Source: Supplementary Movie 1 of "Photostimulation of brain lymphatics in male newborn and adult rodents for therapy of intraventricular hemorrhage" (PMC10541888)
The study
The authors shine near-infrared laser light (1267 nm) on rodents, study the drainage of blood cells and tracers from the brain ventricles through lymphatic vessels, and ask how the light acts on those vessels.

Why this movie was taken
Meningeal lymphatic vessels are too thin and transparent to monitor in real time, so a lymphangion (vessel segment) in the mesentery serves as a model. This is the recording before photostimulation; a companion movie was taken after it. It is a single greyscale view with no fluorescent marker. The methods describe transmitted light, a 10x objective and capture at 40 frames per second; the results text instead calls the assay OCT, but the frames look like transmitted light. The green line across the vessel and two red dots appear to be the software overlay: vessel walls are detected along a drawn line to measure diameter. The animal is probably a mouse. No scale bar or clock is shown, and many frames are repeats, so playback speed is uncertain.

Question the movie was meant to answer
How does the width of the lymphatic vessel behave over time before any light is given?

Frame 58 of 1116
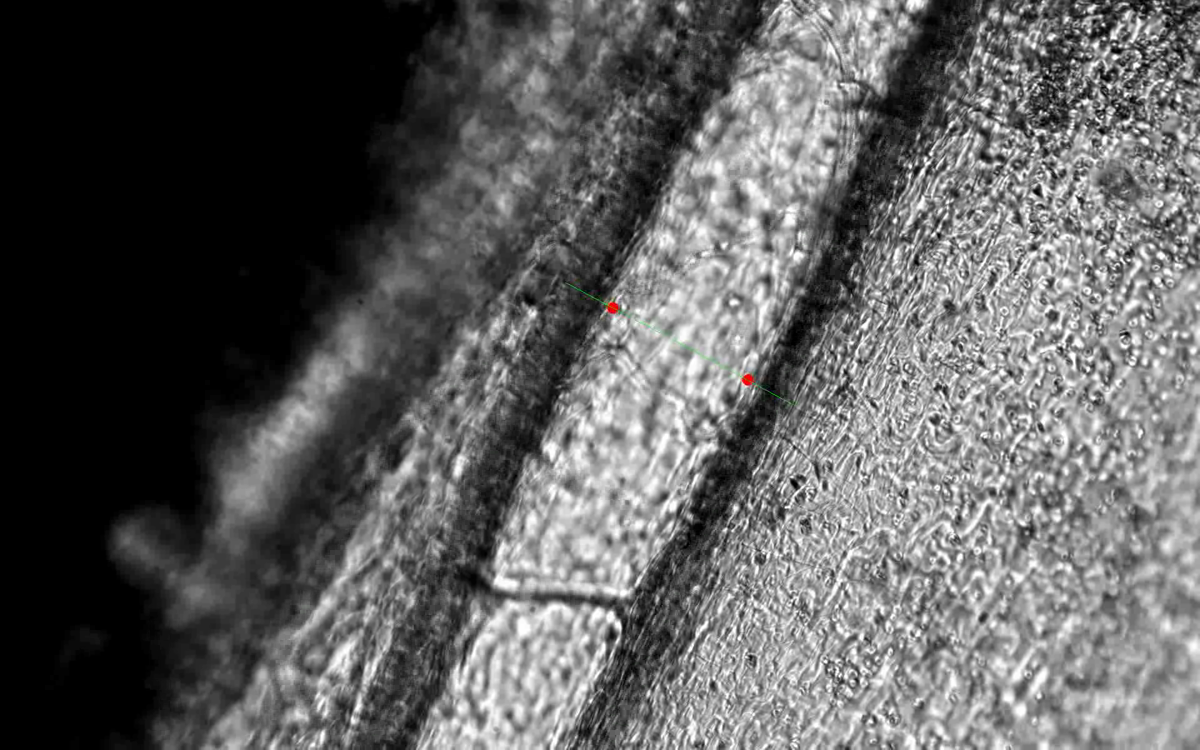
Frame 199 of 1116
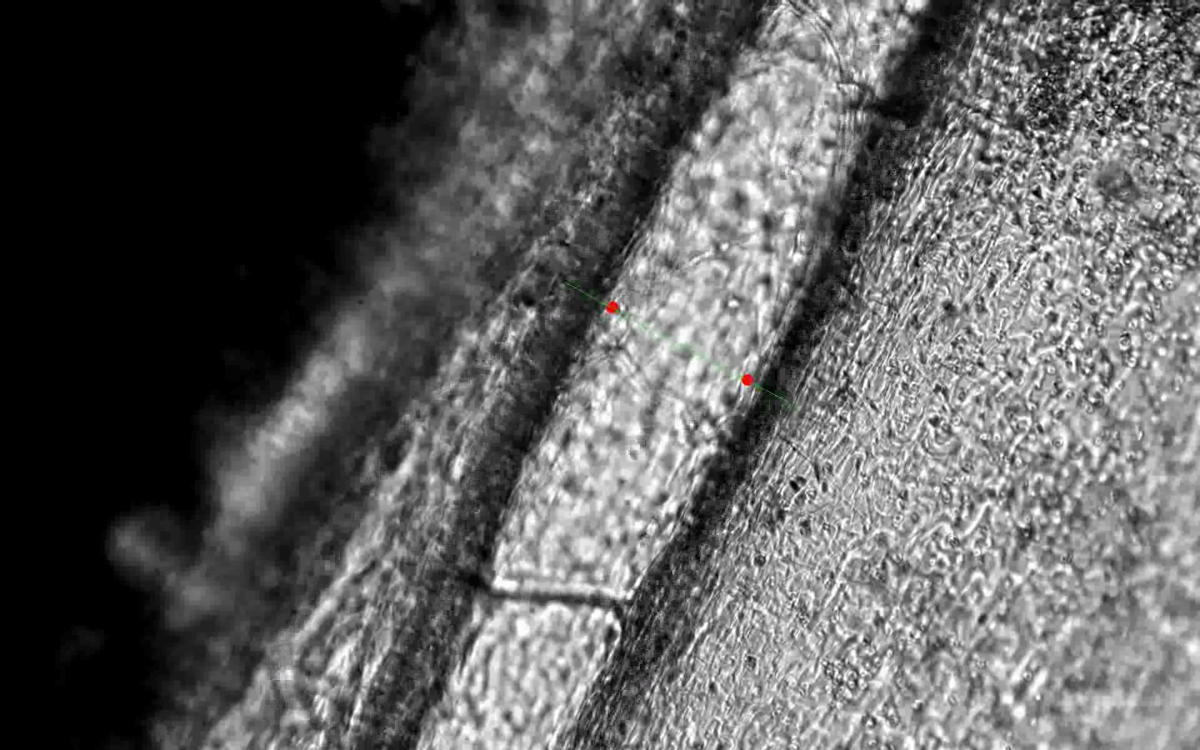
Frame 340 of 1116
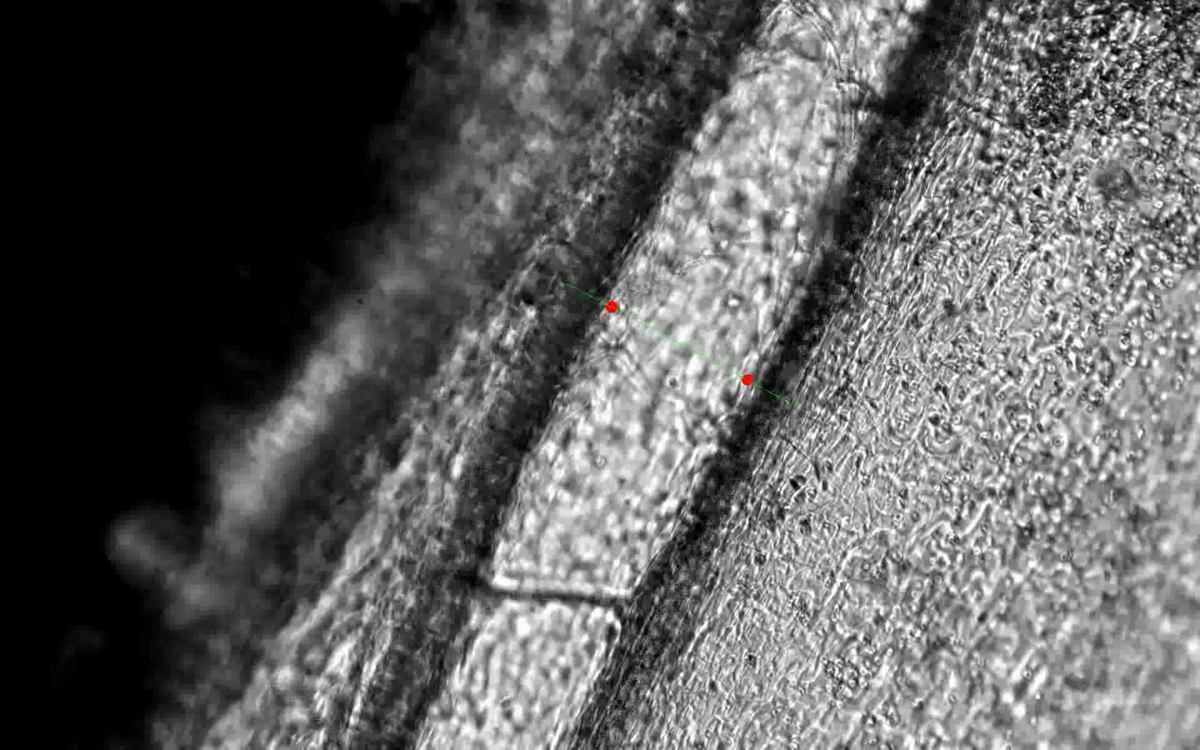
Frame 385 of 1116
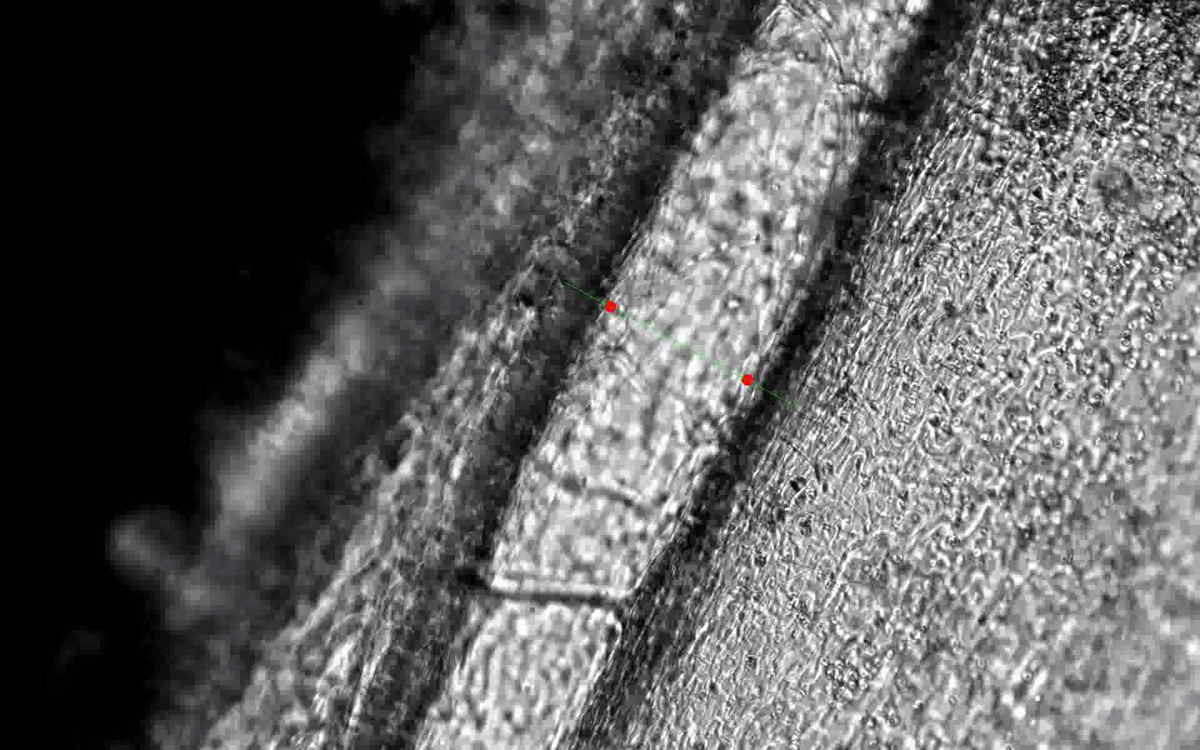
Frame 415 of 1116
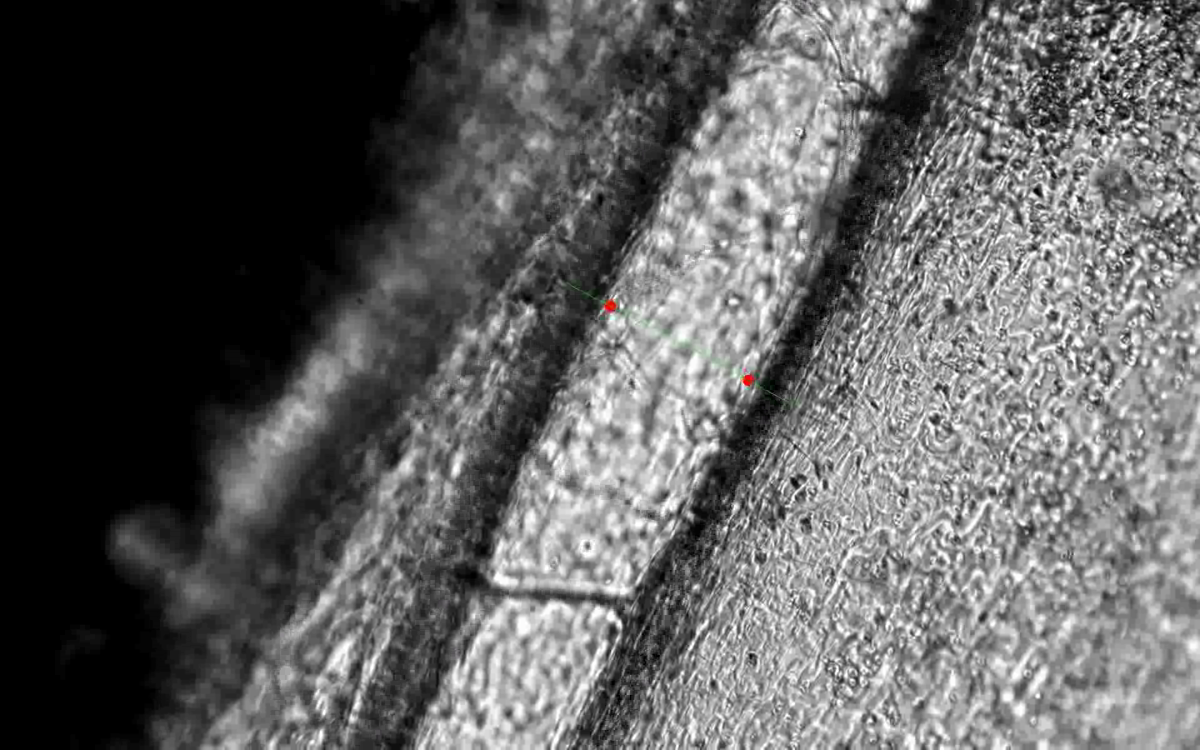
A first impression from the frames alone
Lymph surges, stalls and reverses with no beat in this segment. Cells carried by lymph speed up to about one vessel width per 12-18 frames, stop, and sometimes run backward, while the tracked walls stay within a few percent (seen). In the textbook account a collecting vessel moves lymph by squeezing its own segments. Here the segment acts as a conduit, and the drive probably comes from neighbouring segments, gut or breathing (inference). Strong flow is known to inhibit pumping in collecting lymphatics, so throughflow could itself be keeping this wall quiet before light. If so, a width trace alone would misjudge transport both before and after illumination.

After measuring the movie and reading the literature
Lymph surges and reverses while walls barely move
In one 28-second film of a gut-membrane lymph vessel before light treatment, most forward rushes of cells came with a width change of no more than about 2% in the visible segment, which fits the known passive-pipe behaviour of lymph vessels; what drives the flow is not seen, one rush came with a weak squeeze, and some sudden speed changes fall at or near apparent breaks in the recording.

What is missing comes first. The film shows one vessel for about 28 seconds and nothing on either side of it. What drives the lymph, and whether flow keeps the wall quiet, cannot be tested here.

A collecting lymphatic is usually described as a chain of small hearts: each segment fills, squeezes and passes lymph through a valve. The first reader saw lymph moving in fits and starts while the wall stayed nearly still.

The flow is real. In a straightened view, dozens of cells draw clear lines. They run forward at 10-16 px per frame, stall, and in two clear episodes turn and travel backward, near frames 388-470 and 880-918. If the width trace is matched to Fig. 3c, the surges are about 0.3-0.5 mm/s.

I count eight forward surges. One begins with a weak contraction: at frames 50-100 width falls about 4%, slightly later below the lower valve. So 'no beat' is wrong. Two more begin at or soon after likely breaks in the recording. The other five have no such dip; width along the segment changes by about 2% or less, enough to move the column some 30 px, while cells travel hundreds. Against my reading, two of those five fall in slow narrowings of about 1-1.5%, and two run while the vessel is still recovering from the early contraction. The same kind of measurement finds the 22-31% beats of Movie 2.

The recording has faults. At frame 685 the wall steps 1.9% in one interval, and around 515-517 three slow cells lose their tracks together. I infer missing frames; a sharp slowing near 399 is unresolved. Abrupt changes there should not be read as physiology, but smooth turns and accelerations elsewhere stand.

Neighbouring segments are the likeliest drive, by inference, with gut movement a rival. Flow was not locked to breathing, in a weak test. In Movie 2, 5 of 12 tracked cells move forward at steady width and 3 backward, but 2 move with a beat.

Fig. 3c plots the width and calls the baseline weak pumping; I found nothing in the passages read about cell speed or reversal. The biology is known: a review describes lymphatics acting as conduits, and Doppler OCT shows pulses with brief backflow. What is left is narrow: in this one baseline, width is a poor stand-in for transport. A gap-free film of several segments with breathing recorded would decide it.

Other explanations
1. Gut peristalsis or handling of the mesentery upstream: about 20%; this field cannot separate it from neighbour pumping.
2. This segment's own weak pumping as main drive: about 12%. For: contraction at 50-100 with a surge at its start; slow narrowing in two later surges. Against: volume too small, no matching dip in 5 of 8 surges.
3. Breathing: about 10%. For: tissue pulses every 58 frames. Against: cells stay stalled through two breaths at 60-160; circular-shift phase test p = 0.49. That test is weak: 99 bins, no positive control, breath spacing disturbed by likely breaks. A small breathing or heartbeat ripple is not excluded.
4. Recording breaks: likely cause of the abruptness at 517 and 685, possible at 399, 843 and 983. They do not explain smooth turns at 388 and 880 or smooth accelerations at 160-200 and 1040-1090.
5. Flow-induced inhibition of the wall: an addition, untested.

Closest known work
Nearest opened: PMC7763507 (review). It says that with enough upstream pressure contractions stop and lymphatics 'behave like conduits' (citing Quick 2007), that imposed flow inhibits pumping (Gashev), and that partly open valves allow backflow. Same idea. Left as new: only this one example, in which cell flow and width along a whole visible segment are read together from a published before-light baseline.
PMC4932526 (opened): Doppler OCT in mouse hindlimb; pulsed flow in 37 of 47 measurements, transient backflow in 5 of 37; cites reversals from cell tracking and 350-1,500 um/s in rat mesentery (Dixon). Same: surges, reversals, similar speeds. Differs: site, method, pulses about 20 s apart.
PMC8357335 (opened): summarises Dixon's in situ lymphocyte velocimetry in rat mesentery.
PMC6650476 (abstract only): valves open at rest, some backflow.
Not readable: Dixon 2007 PMC1989687 and Gashev 2002 PMC2290232. Quick 2007 is known only through the review. Dixon's papers may hold the same result.

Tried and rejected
Breathing lock (p = 0.49, weak test) and flow-width correlations (near zero, no positive control), a check. Hidden contraction elsewhere in the visible segment: only the early dip and slow drifts of about 1-1.5% found; flickering rows are edge jumps and 17 of 47 were dropped. Exact repeats: none between consecutive kept frames, every second one. Flow before against after light: not made, Movie 2 gave only 12 tracks and its 2362 frames do not fit the 28-s plot at 40 fps.

